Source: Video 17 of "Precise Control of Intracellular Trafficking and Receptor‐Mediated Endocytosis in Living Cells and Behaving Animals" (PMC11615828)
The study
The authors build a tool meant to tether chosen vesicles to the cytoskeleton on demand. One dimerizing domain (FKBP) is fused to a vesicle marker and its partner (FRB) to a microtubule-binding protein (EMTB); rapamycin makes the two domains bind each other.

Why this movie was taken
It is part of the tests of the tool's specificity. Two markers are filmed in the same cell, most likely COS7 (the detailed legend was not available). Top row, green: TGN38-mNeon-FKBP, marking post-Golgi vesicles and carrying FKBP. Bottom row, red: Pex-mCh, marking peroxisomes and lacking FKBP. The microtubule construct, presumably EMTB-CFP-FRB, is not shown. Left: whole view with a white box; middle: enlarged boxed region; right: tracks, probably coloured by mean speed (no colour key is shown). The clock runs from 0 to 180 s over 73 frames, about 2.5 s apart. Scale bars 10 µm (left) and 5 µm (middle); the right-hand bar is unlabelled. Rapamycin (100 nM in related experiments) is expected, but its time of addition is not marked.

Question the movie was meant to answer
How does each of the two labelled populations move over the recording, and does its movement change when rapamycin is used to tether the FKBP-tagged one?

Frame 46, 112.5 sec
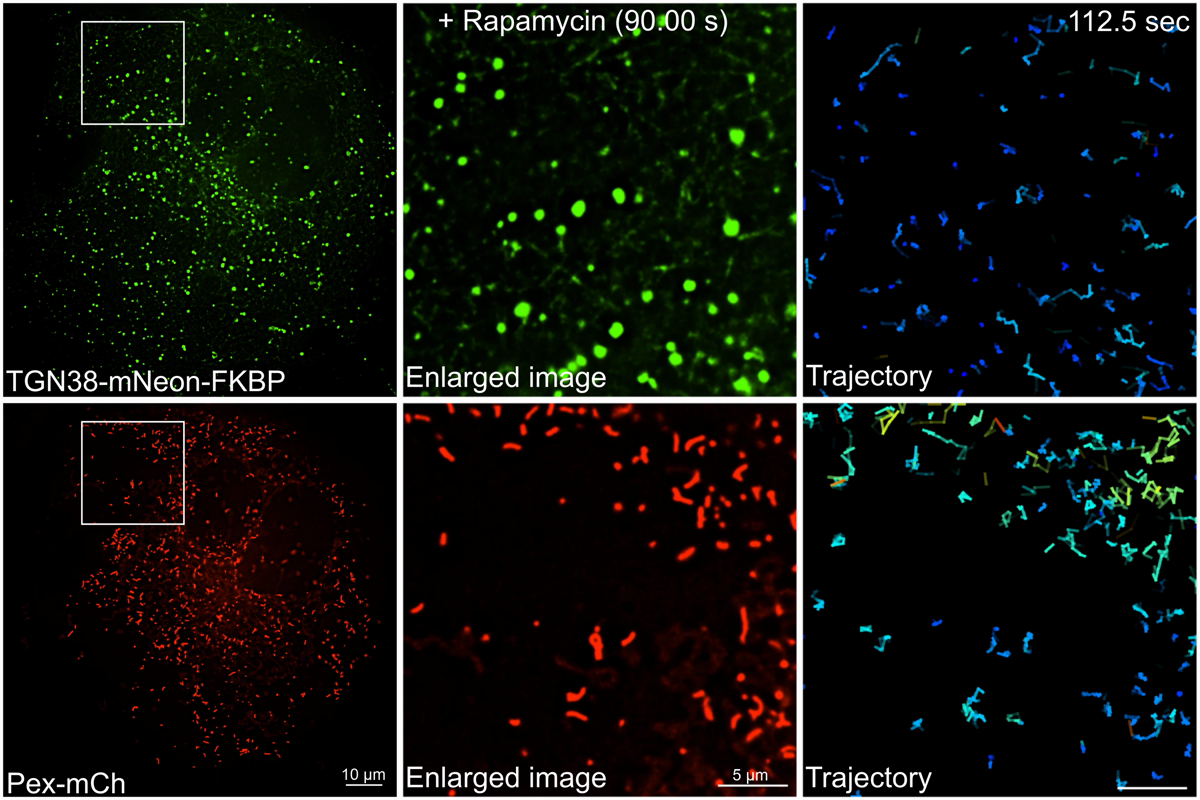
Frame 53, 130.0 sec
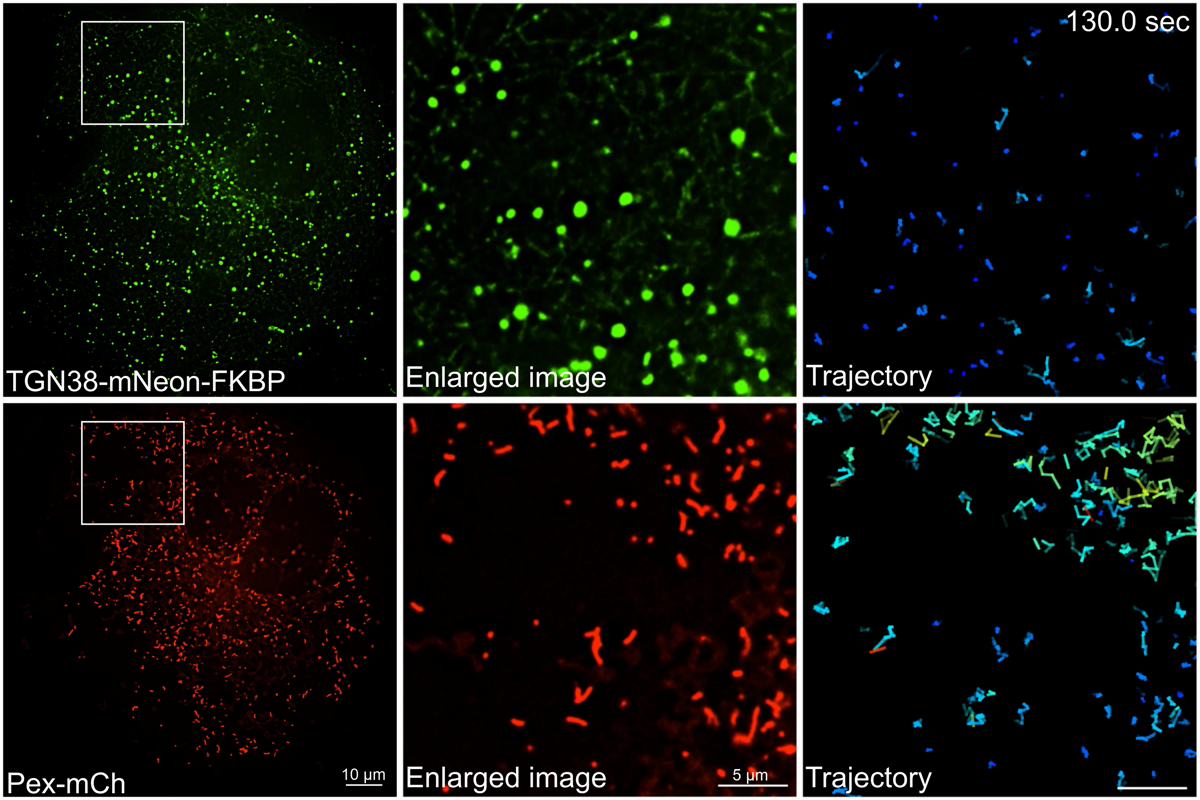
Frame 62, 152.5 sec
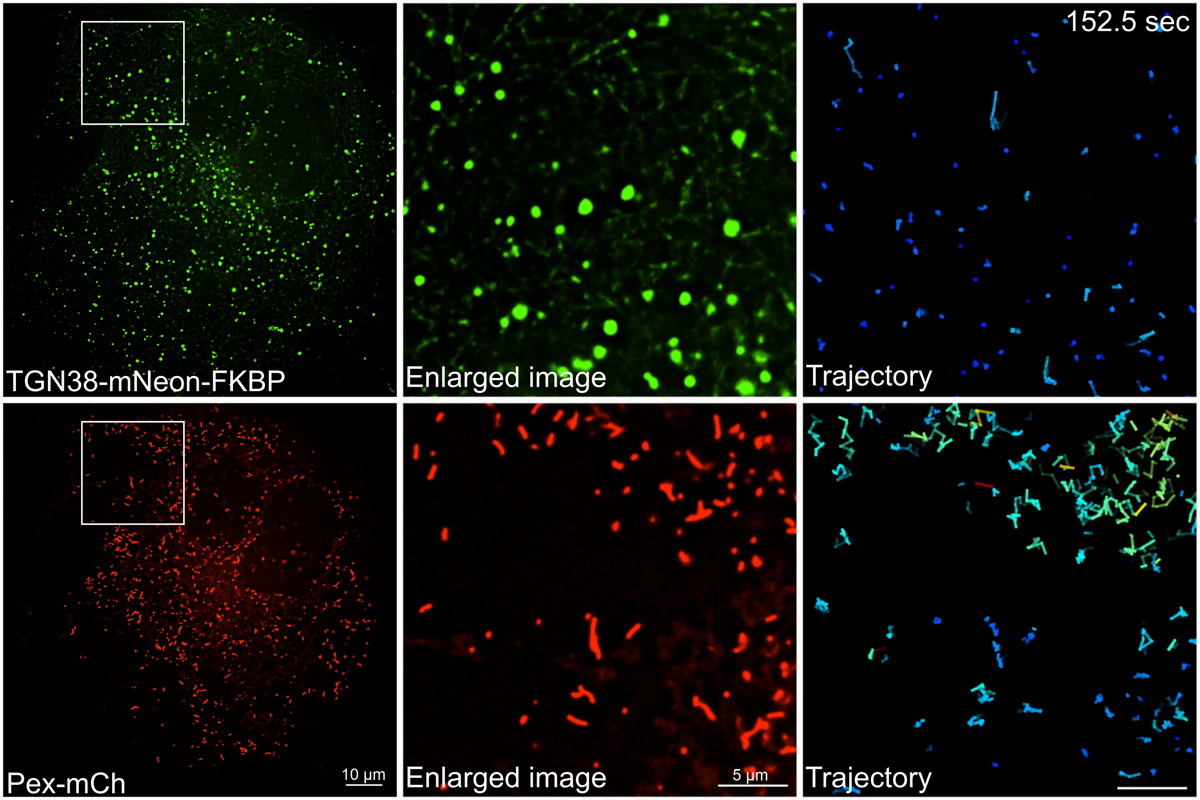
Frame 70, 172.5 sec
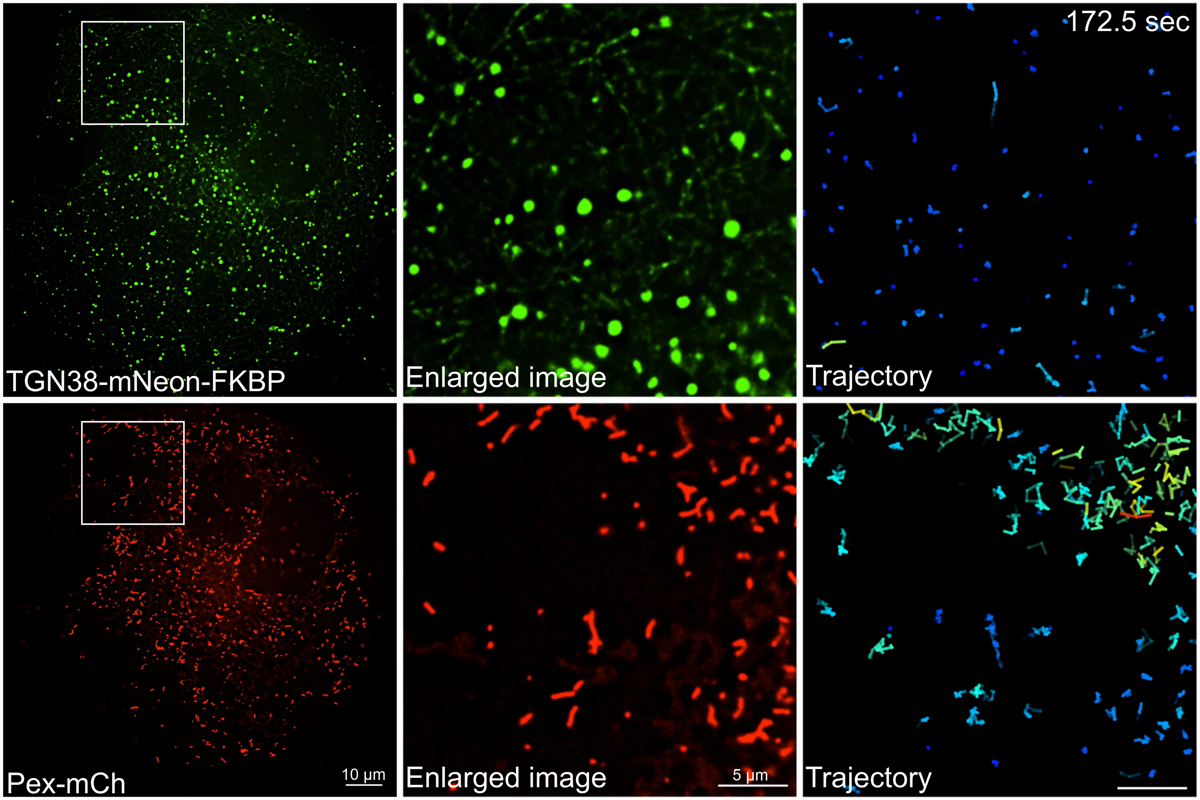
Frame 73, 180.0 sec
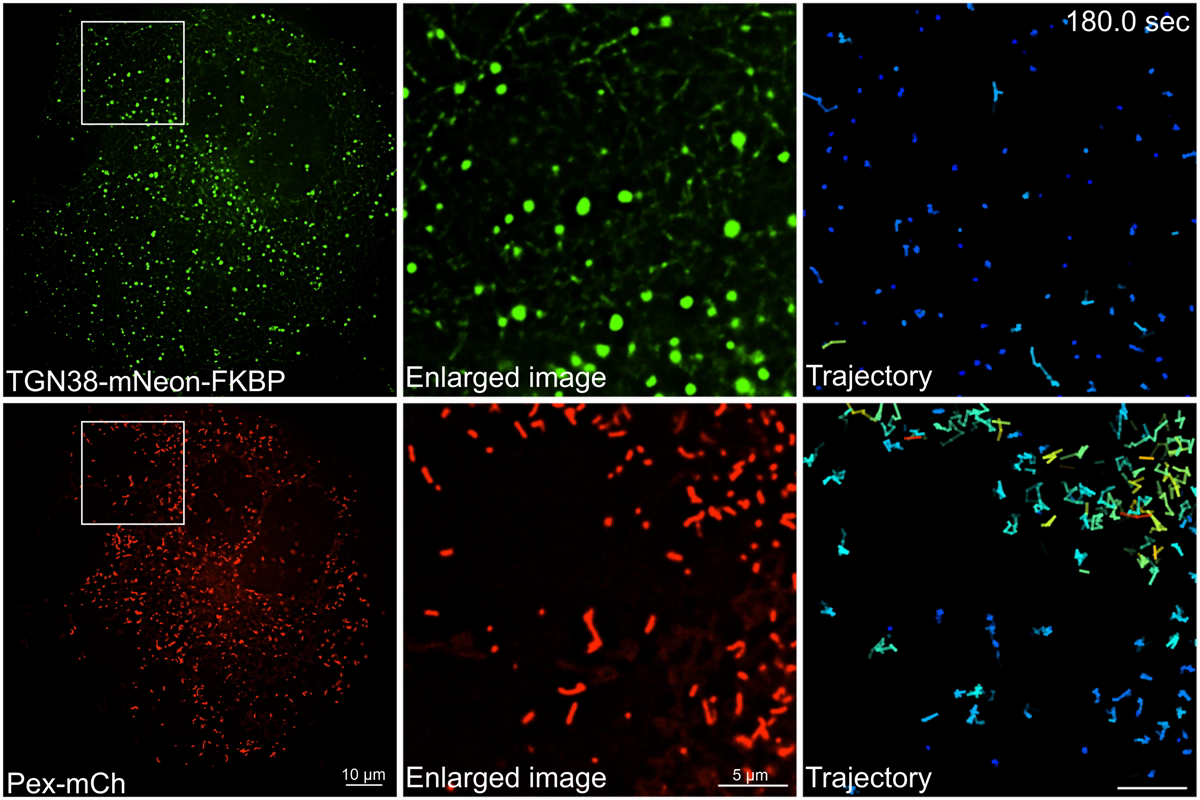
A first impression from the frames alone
Held vesicles may act as position markers for the microtubules, suggesting that peroxisome shaking is not mainly filament shaking. Seen: after capture, TGN38 vesicles step about 0.08 µm per 2.5 s while peroxisomes still step about 0.37 µm, as before the drug. Inference: vesicles anchored to microtubules should follow any filament bending or sliding, so their stillness limits how much those filaments move. If crosslinking had stiffened the network instead, peroxisome shaking driven by filaments should have fallen, and it did not. This weakens the earlier suggestion of microtubule shaking and favours motors on the peroxisomes, ER contacts or actin forces. Caveats: the two organelles may use different microtubules, and the fast peroxisome group is not where most large vesicles lie.

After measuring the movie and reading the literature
Peroxisomes jiggle while nearby microtubules barely move
In 2 of 2 filmed cells, once other particles were glued to the microtubules, those particles and the filaments they lit up moved only about 0.03-0.05 micrometres per 2.5 seconds while nearby peroxisomes kept moving several times further, which argues that filament shaking is not the main source of peroxisome jiggling on that time scale; what does drive it was not tested.

What could not be tested comes first. Filaments are invisible before rapamycin in this movie, so their earlier motion in this cell is unknown. No single filament was tracked beside a peroxisome, and no drug against motors, actin or ER contacts was used with peroxisomes in view. The cause of peroxisome jitter is therefore open.

What is seen is clear. After rapamycin, TGN38 vesicles drop from a median step of 0.20 to 0.045-0.048 µm per 2.5 s, while peroxisomes go from 0.32 to 0.28-0.30 µm. In the fast upper-right area, where the reader feared a mismatch, vesicles fall from 0.34 to 0.05 while peroxisomes stay at 0.45-0.47; isolated peroxisomes agree.

The green marker then outlines filaments, which allows the reader's own refuting test after the drug. Filament patches move 0.034 µm beside peroxisomes moving 0.286 (439 pairs), and an imposed 0.46 µm shift is recovered. Video S15 repeats it: 0.032 against 0.141 µm (236 pairs). So the contrast holds in 2 of 2 cells, about 8-fold and 4-fold.

Could tethering have quieted shaking present earlier? EMTB filaments without drug are just as still in 3 of 3 cells: 0.036-0.039 µm in both S1 cells, and 0.039 before and 0.037 after in the S4 peroxisome cell, whose image is coarse. When peroxisomes themselves are tethered, in that one S4 cell, their steps fall about five-fold; motion carried by filaments should have survived.

Several results pull the other way. Peroxisomes do slow in two areas, 0.46 to 0.36 and 0.21 to 0.15, so "as before" is too strong. Some held vesicles still travel: over 20 s their mean square displacement in the lower right (0.20 µm²) approaches that of peroxisomes there (0.32). Filaments shift about 0.15 µm in 25 s (S1). The absence of step correlation (0.015) is weak evidence, because filament steps are near the measuring floor. Patches average several filaments, and EMTB may stiffen them.

I conclude, at about 80%, that on the 2.5 s scale filament shaking is not the main source of peroxisome jitter in these two cells. Favouring motors, ER or actin is inference.

The paper plots the speed difference (Figures 2c, S14c) and the arrest of tethered peroxisomes (Figure 1c) to show specificity. I found no filament measurement in the parts read. The nearest opened paper, Lin et al. 2016, already describes COS-7 peroxisome jitter as ATP-driven, cytoskeleton-dependent diffusion. What remains new is a direct, same-place comparison with labelled microtubules: a modest extension, not a mechanism.

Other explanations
1. Microtubule shaking carries peroxisomes (about 8%). For: single-filament or unlabelled-filament motion could escape patch registration; slow drift exists. Against: amplitude gap in 2 of 2 cells; tethering stops peroxisomes in 1 of 1.
2. Crosslinking stiffened the network and hid earlier shaking (about 8%). For: unseen before drug in the main cell; peroxisomes slow by a fifth to a third in two areas. Against: EMTB still without drug in 3 of 3 cells; upper-right peroxisomes did not slow.
3. Tracking error as the whole story (about 4%). For: scrambled links give 0.58-0.64 µm. Against: isolated peroxisomes agree.
4. A real secondary drag on peroxisomes from tethering: possible, not exclusive; Figure S14c also settles near 0.9. Time, bleaching and detection not excluded.
5. Active diffusion from microtubule-based traffic (PMC4895713): compatible with, and perhaps the detailed form of, the best explanation; not tested here.

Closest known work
PMC4895713 (Lin et al. 2016; opened by keyword) is nearest: COS-7 peroxisome random motion is diffusion-like (alpha about 1), ATP-dependent, reduced by nocodazole and further by latrunculin. Same: cell type, linear MSD. Left as new: a direct amplitude comparison of peroxisomes with labelled microtubules in the same spot, in 2 cells.
PMC11615828 (source; opened): the movies and the speed difference; differs as stated.
PMC13015778 (opened by keyword): cites Kulic et al. 2008, on microtubule movement in organelle transport. Kulic itself (PMC2481308) was not open; that it argues the opposite for peroxisomes in fly cells is recalled, not checked.
PMC5888202 (opened by keyword): MIRO1 as a peroxisome motor adaptor in COS-7; a candidate force.
PMC5294785, PMC6307868, PMC6125338: search results only; ER tethers and myosin-II as other candidate influences.

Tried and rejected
Location caveat: matched areas removed it for the upper right, but peroxisomes slowed elsewhere. Linking error: scramble shows some, isolated peroxisomes show it is not the cause. Pre-drug patches in the main movie: median 0.129 µm, but only 67% pass (39% upper right) and no filaments are visible, so they measure moving vesicles and haze, not filaments; no pre-drug filament value for this cell. Coupling of peroxisome and filament steps: none seen (0.015 main, 0.041 S15), but underpowered because filament steps are at the measuring floor. Ruling out post-Golgi traffic: withdrawn. S2 (10 s interval, remodelling cell) and S5 not measured. Kulic 2008 could not be opened. No call remained for further measurement at this revision.

